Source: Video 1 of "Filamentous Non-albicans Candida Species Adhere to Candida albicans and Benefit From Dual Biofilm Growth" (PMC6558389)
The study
The authors grow Candida albicans and other Candida species, alone or in pairs, in a flow chamber modelling the oral cavity, and image how cells attach, detach and build biofilm.

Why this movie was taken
It is the C. albicans single-species time-lapse, one of three monoculture movies (the others are C. dubliniensis and C. tropicalis). The strain is probably wild-type CAF2-1, but this is not stated for the movie. Cells are in Spider medium, which promotes filamentation, at 37°C, with flow of 3.3 ml/min (0.8 dynes/cm2). Cells are seeded for 1 h, then cell-free medium is circulated. Imaging is dark field, a single view without a fluorescent reporter: brightness is light scattered by cells and biofilm. Images were taken every 2 min in the first hour, then every 15 min. The printed clock runs from 0.10 to 13.00 h. The red scale bar's length is not given for the movie.

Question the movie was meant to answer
How do attachment, detachment, cell shape and surface coverage change over time when C. albicans grows alone under flow?

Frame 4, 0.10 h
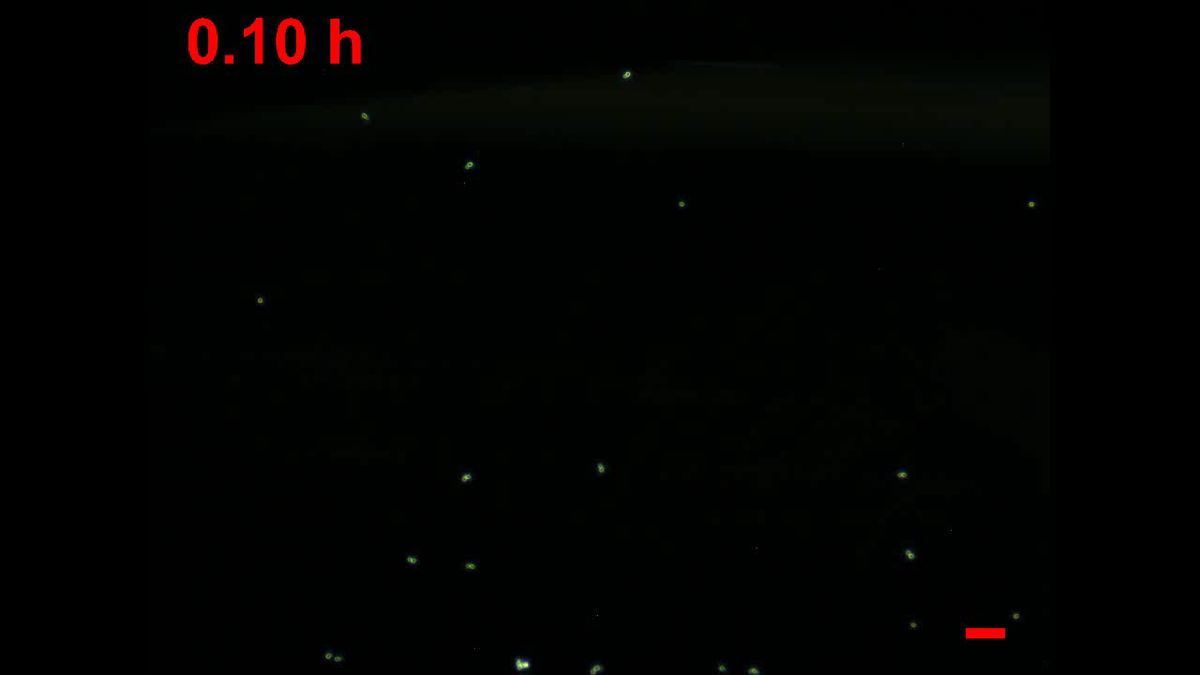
Candida albicans is beginning to colonise the chamber surface, and its cells are still sparse and almost all in the yeast form. In dark field each cell shows by the light it scatters: about twenty compact bodies or small groups, well separated, with a few close pairs that could be mother and bud or two cells that landed together. One cell is drawn out to one side, by less than its own diameter, so it may have arrived with a very short germ tube or a bud. Long hyphae are absent. The broad hazy streaks are probably suspended cells or clumps swept past during the exposure, not biofilm.

From other work in a similar flow system, cells first roll on the surface; Eap1 and Hwp2 matter for the first firm hold, while Als1 and Als3 matter more for keeping it (PMC6707306). Warmth and Spider medium activate Ras–cAMP–PKA signalling and Efg1, so cells extend hyphae that strengthen adhesion and give the biofilm its framework. Flow opposes this by pulling at every cell, while also bringing nutrients and, during the first hour's seeding, new cells.

The clock places this frame about six minutes in, probably during seeding, so coverage should depend mainly on arrivals. One frame cannot show which cells are firmly held. After seeding, the experiment tests whether growth and filamentation outpace detachment.

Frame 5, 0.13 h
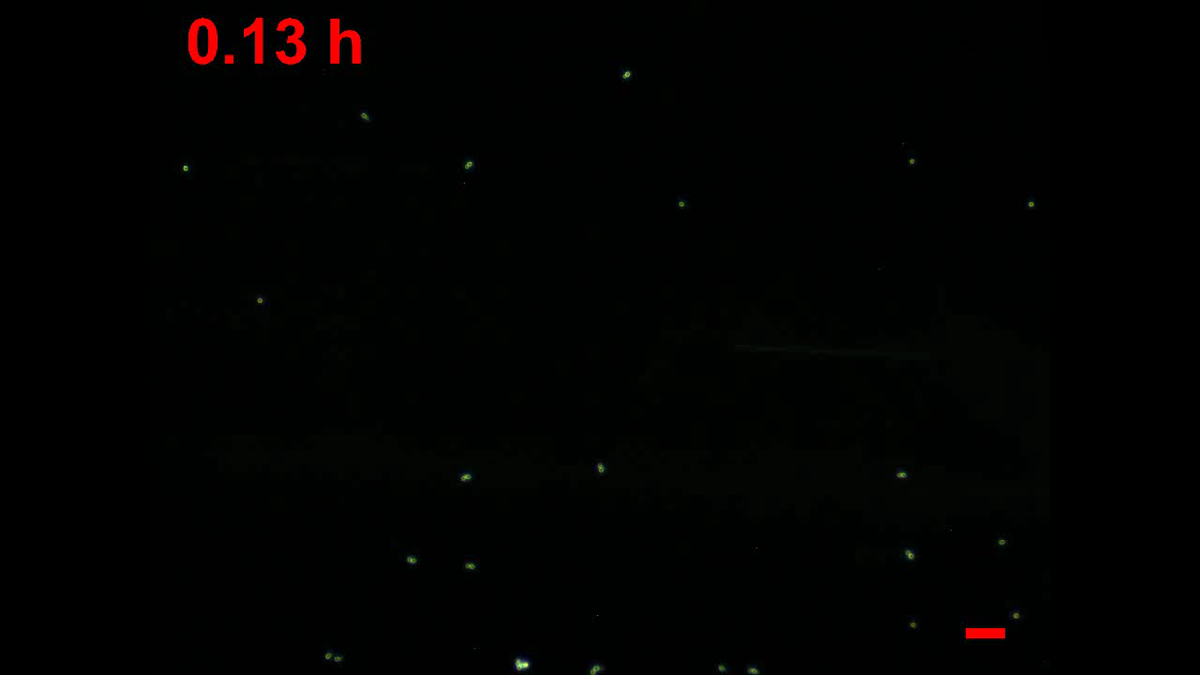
The C. albicans population is growing by arrivals from the flow: three new cells, well apart from one another, have appeared on the surface in about two minutes, and all twenty cells and groups seen before are still in place. Division cannot explain these additions, because each lies far from any possible mother and two minutes is much too short for a budding cycle. Sedimentation and flow probably bring yeast close to the wall, where surface forces and adhesins already on the cell wall can capture them. Holding position through the interval suggests attachment, but not yet a strong bond.

The large hazy streak has gone and new ones have appeared, as expected of suspended cells or clumps smeared along the flow during exposure, while one faint patch that stays put may be background. The thin straight line is likewise too long and sudden to be a hypha. The attached cells remain compact apart from the one slightly drawn-out cell, so filamentation has hardly started here.

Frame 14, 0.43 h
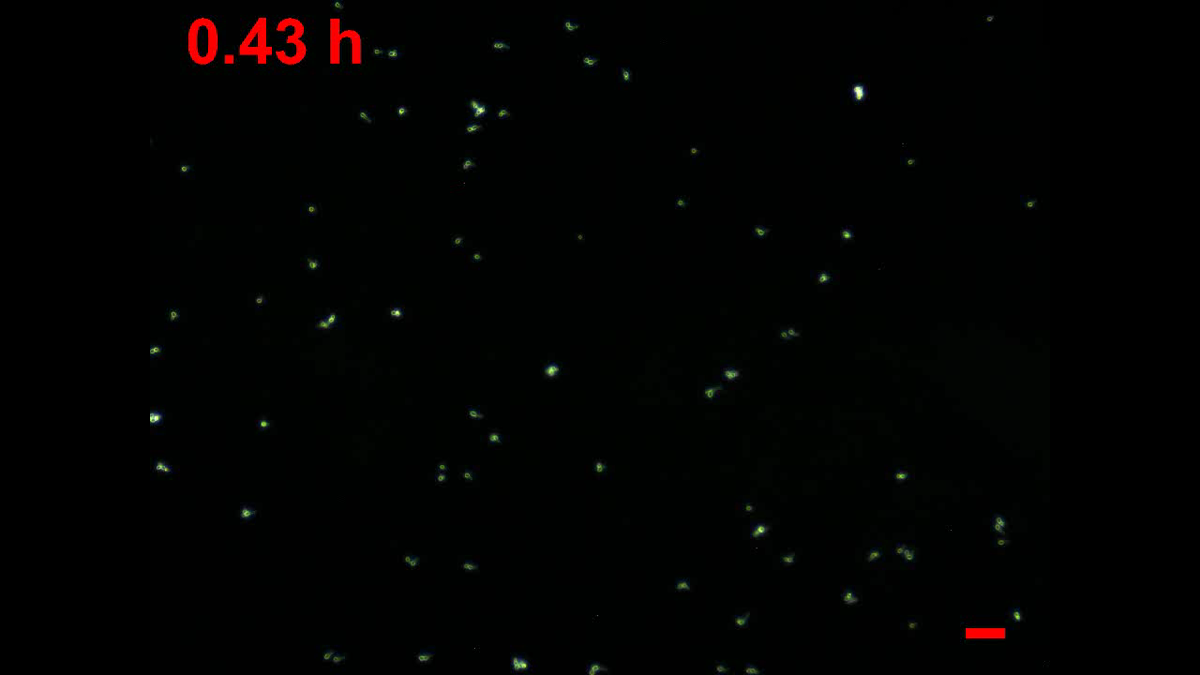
Seeding is still filling the surface with C. albicans, and capture far exceeds loss: attached cells and small groups have tripled, from 23 to nearly seventy, in about 18 minutes. The newcomers are scattered and arrived through most of the interval, so delivery from the flow, not budding, drives this rise. Every cell seen at 0.13 h is still in place, so the early bonds, probably surface forces reinforced by wall adhesins, withstand this flow for at least 18 minutes. Capture can fail, however: one cell that touched down by 0.17 h was gone two minutes later.

Some cells now sit in groups. One single cell gained a touching partner within about four minutes, too fast for a bud to grow, so a second cell probably landed beside it; other groups, including two clumps of about three, settled ready-made at 0.17 h. Adhesins can bind cell to cell, but chance or local flow around a settled cell could also place neighbours together.

Germination has begun. The cell that was already drawn out now bears a tapering tube about one cell diameter long that has lengthened steadily, a later arrival has grown one since about 0.30 h, and a cell that landed round at 0.13 h began to elongate near 0.37 h. The hyphal programme is thus switching on while seeding continues.

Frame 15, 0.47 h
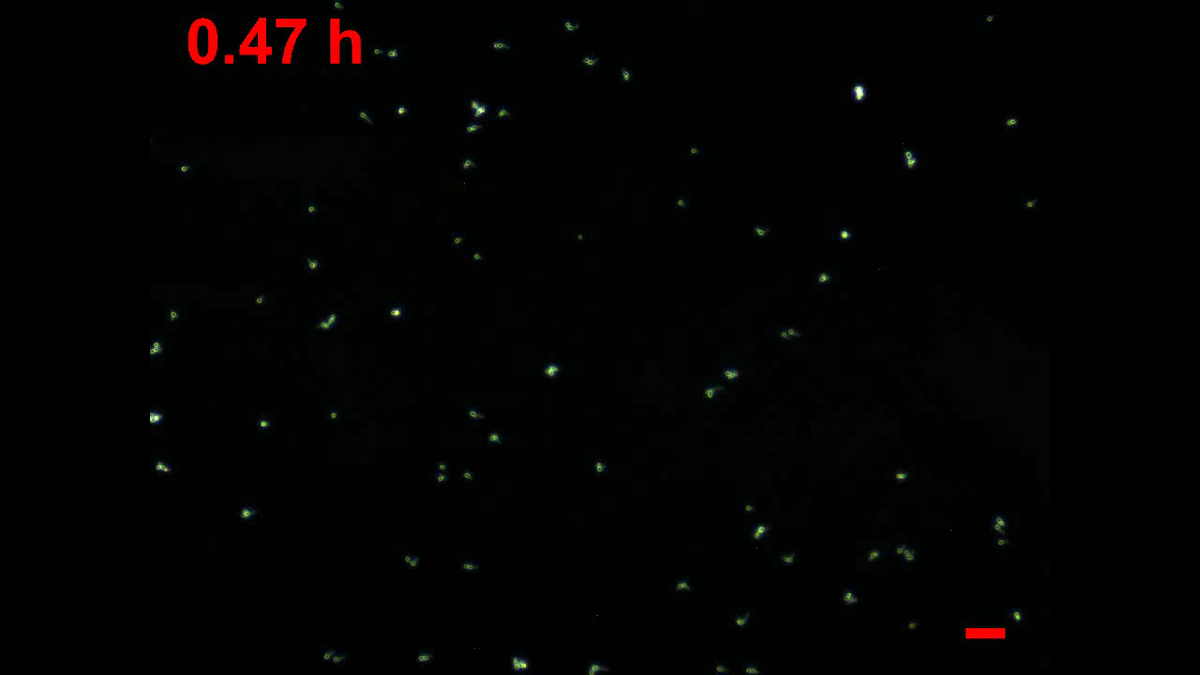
*C. albicans* is still arriving faster than it is lost, while attached cells go on germinating. In about two minutes an isolated pair has landed, a single cell has become a cluster of about three, an existing pair has gained a third cell, and one new single cell has appeared, with no clear losses. Budding is too slow for this, so the isolated pair probably came in joined, while cells or small clumps were caught against settled ones, perhaps by cell-to-cell adhesins.

Several ring-like cell bodies carry a faint, tapering extension, an early germ tube that has hardly changed since 0.43 h. That fits the known speed: in other work hyphal tips advance about 0.25 to 0.37 µm per minute (PMC8546852), so two minutes adds almost nothing. Many extensions point roughly the same way, but their angles differ and their bodies are sharp, so smearing by flow is unlikely; what sets the shared direction is not shown. The hyphal programme is running during seeding, before biofilm forms.

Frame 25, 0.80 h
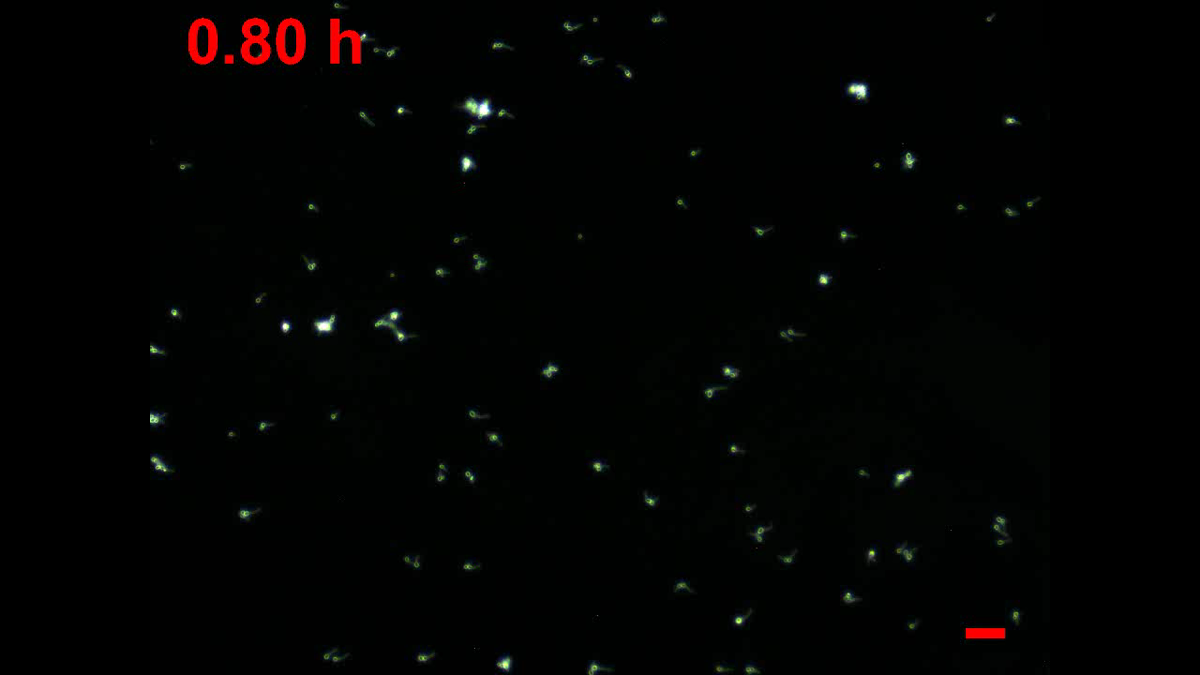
*C. albicans* is now filamenting across the surface: most cells carry one slender extension from a still-round body, and extensions followed cell by cell have gained about half to most of a cell diameter in 20 minutes. That steady growth firmly supports the germ-tube reading. Ras–cAMP–PKA signalling through Efg1 has probably polarised secretion and actin to one tip. The tubes share a strong bias: in about four of every five isolated cells measured, they point toward the same side. Flow may set this, either by bending the tubes or by how a germinated cell comes to rest, but the frames do not show which.

Seeding continues more slowly: about fourteen new sites were colonised, against more than forty in the 18 minutes before 0.43 h, perhaps because fewer suspended cells remain. Several existing groups enlarged in sudden steps, as cells or clumps landed on them, and one of these is now clearly the largest. One pair gained an arm that soon reoriented to meet a neighbouring cell, too fast for growth, so flow probably swung a tethered chain. Hyphal adhesins such as Als3 may now help this capture.

Nearly all earlier cells remain, but one cluster shifted or was replaced nearby, so some bonds may still yield.

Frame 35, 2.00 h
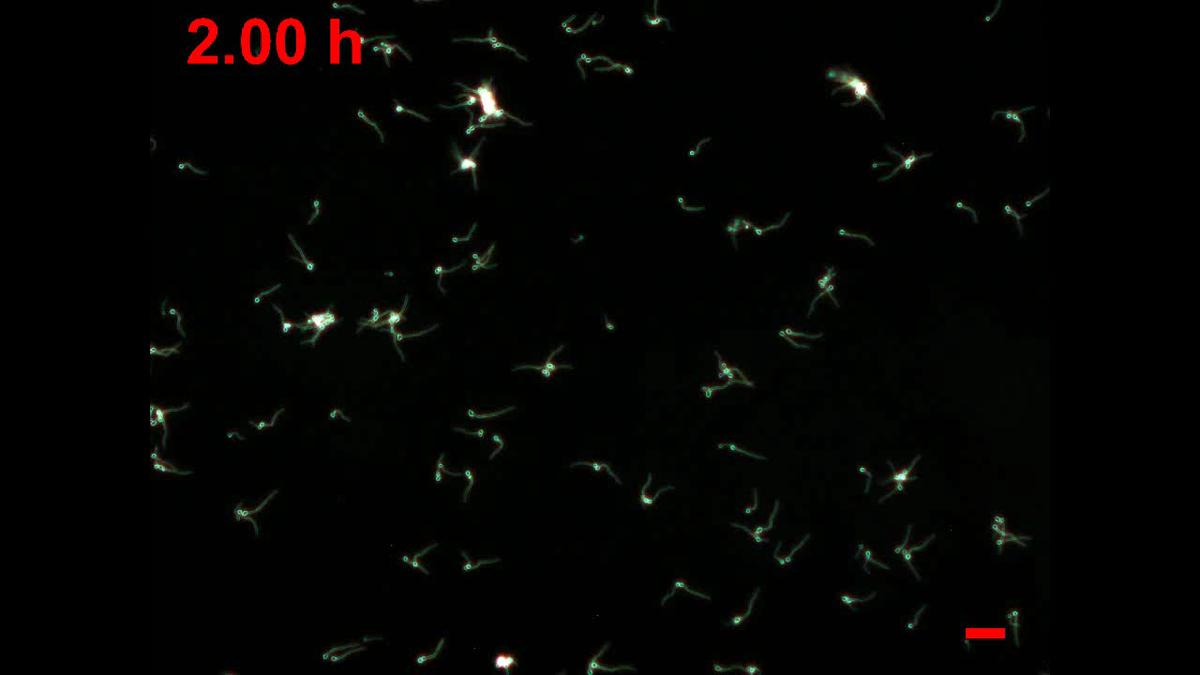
*C. albicans* has moved from arriving to growing in place. Few new sites appear, and hyphae have lengthened steadily, from about one cell diameter to typically three to five. If the bodies are about 5 µm wide, that is near 0.2 µm per minute, at or slightly below rates reported elsewhere (0.25 to 0.37 µm per minute, PMC8546852). Vesicle delivery and wall synthesis at the tip probably drive this, while the cell body stays round. Many cells or pairs now extend two filaments, and compact clumps have sprouted radiating hyphae, some reaching neighbours. A few cells have barely extended.

The movie now catches a detachment. A cell that landed beside a germinated neighbour near 0.83 h had become a small group by 1.75 h; by 2.00 h the group was gone, leaving the neighbour alone, and a similar group lay about a dozen cell diameters away beside another germinated cell. The simplest reading is that one small group let go, was carried along the surface and was caught again. It travelled opposite to the side most early tubes point, so those tubes are probably not simply trailing downstream.

A large clump also rearranged, so attachments can still yield locally, but nearly all other attached cells remain and I see no wholesale loss.

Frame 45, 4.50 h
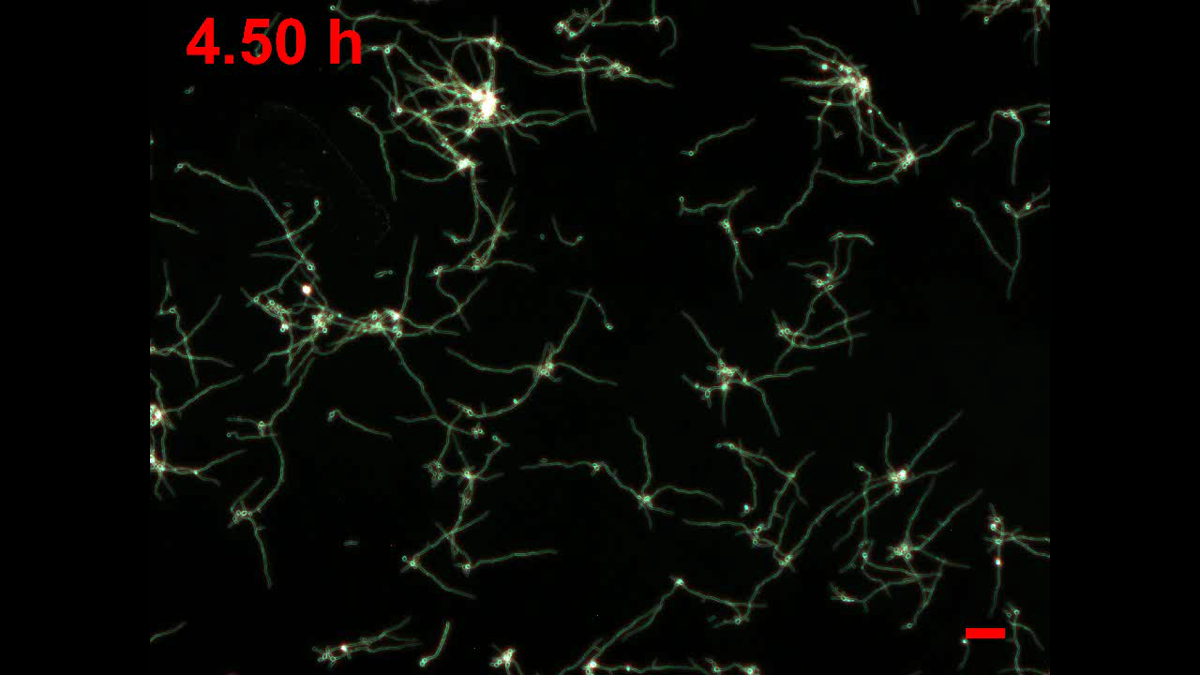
*C. albicans* is now expanding by hyphal growth: isolated filaments have become about three times as long while their mother cells remain anchored. Most extend steadily, near 0.25 µm per minute if cell bodies are about 5 µm wide, slightly faster than before 2.00 h, so sustained tip secretion probably drives it. Multicellular groups spread fastest because many tips radiate from each. Neighbouring groups are joining into an open mesh, although a crossing seen from above does not prove adhesion. Als3 and Hwp1 could strengthen genuine contacts.

Growth is uneven. One filament stopped at about 2.00 h, just after its companion group left, and kept the same length to 4.50 h; a short cell barely elongated at all. Why they stall is not shown.

Local detachment feeds neighbours: by 2.25 h part of a compact clump had shifted toward the next colony, and by about 2.75 h it was lodged there and growing hyphae. A rounded body caught near a hypha at 3.25 h is gone by 4.50 h, while another has appeared elsewhere, suggesting reversible capture. A few small cells also settled in bare areas by 4.25 h. Near 4.50 h some founder clusters carry short extra projections, the first sign of growth behind the tips. Founders mostly persist, so growth clearly outpaces detachment, though much surface remains bare.

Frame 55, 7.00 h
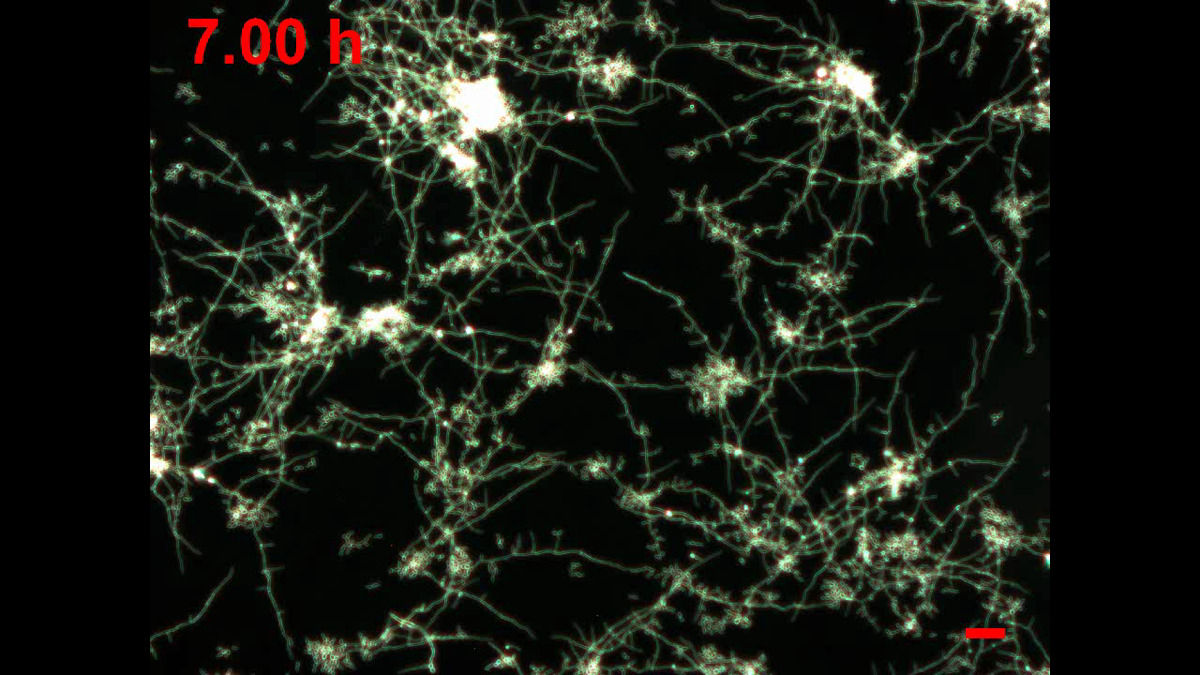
*C. albicans* has added a second way of growing: besides extending at their tips, older filaments and founder bodies are now producing new cells behind the tips. Hyphae that were almost smooth at 4.50 h carry short, spaced side projections by about 5.0 h, and founder sites become rosettes of small oval or elongated cells. The projections lengthen and multiply gradually, most strongly from 6.25 to 7.00 h, so this is growth in place rather than mainly capture. They stay sparse near the tips, which fits other work: compartments behind the tip rest in G1 until lateral yeast emerge, and Pes1 promotes that step (PMC8139900). Here some projections could be hyphal branches or pseudohyphae.

Meanwhile, hyphae keep lengthening and weave most colonies into a mesh, though bare gaps persist. Small cells now dot these gaps, and they come in steps: about fifteen isolated ones are new at 6.50 h and again at 7.00 h, with almost none at 6.25 or 6.75 h. That pattern suggests cells shed from filaments and dropped in pulses, perhaps when flow is briefly disturbed. Bright bodies on hyphae come and go, and a large clump seen at 6.00 and 6.25 h is gone by 6.50 h, so some contacts stay weak while the network holds.

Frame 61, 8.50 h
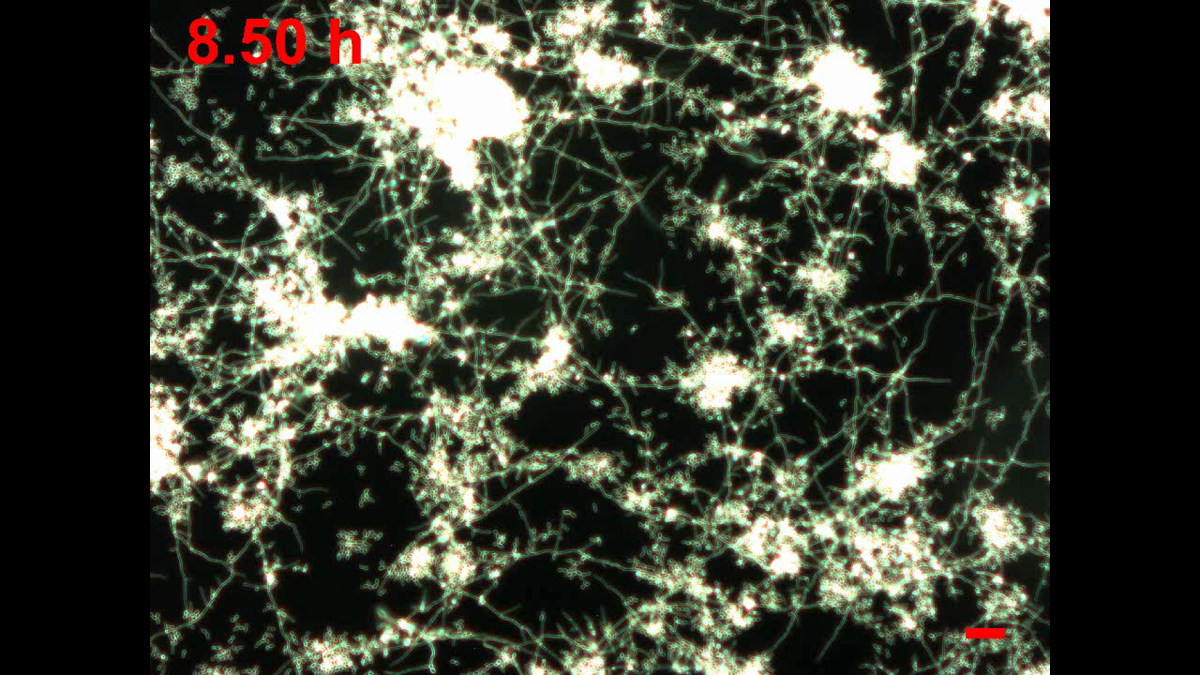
*C. albicans* is now thickening its mesh mainly by making rounded cells. Side projections present at 7.00 h have become clusters of small, ring-like cells along older hyphae, and founder rosettes have swollen until two neighbouring clumps merge. This strengthens the lateral-yeast reading, though some hyphal branches may be mixed in. Because each new cell can bud in turn, the buildup accelerates, most clearly after 7.75 h; saturated scattering hides how much of it is height.

Reseeding arrives as a pulse. Between 7.75 and 8.00 h about fifty isolated cells, pairs and small clumps appear in the bare gaps, one of them a ready-made clump lodged against a hypha; hardly any follow by 8.50 h, and all those counted stay put. As the medium is cell-free, they were probably shed from filaments here or upstream; in a similar flow system yeast budded off hyphae are indeed lost to the flow (PMC5715965). A sudden pulse suggests a shared cause, such as a brief flow disturbance, rather than steady shedding.

The newcomers are oval or elongated and some lengthen or bud, but they show no clear germ tubes after half an hour, and older isolated groups that settled after seeding simply pack in more short cells. Hyphal signalling is perhaps weaker in them than in the founders, for example through Nrg1 repression. Hyphal tips still advance, and one crosses a neighbouring filament.

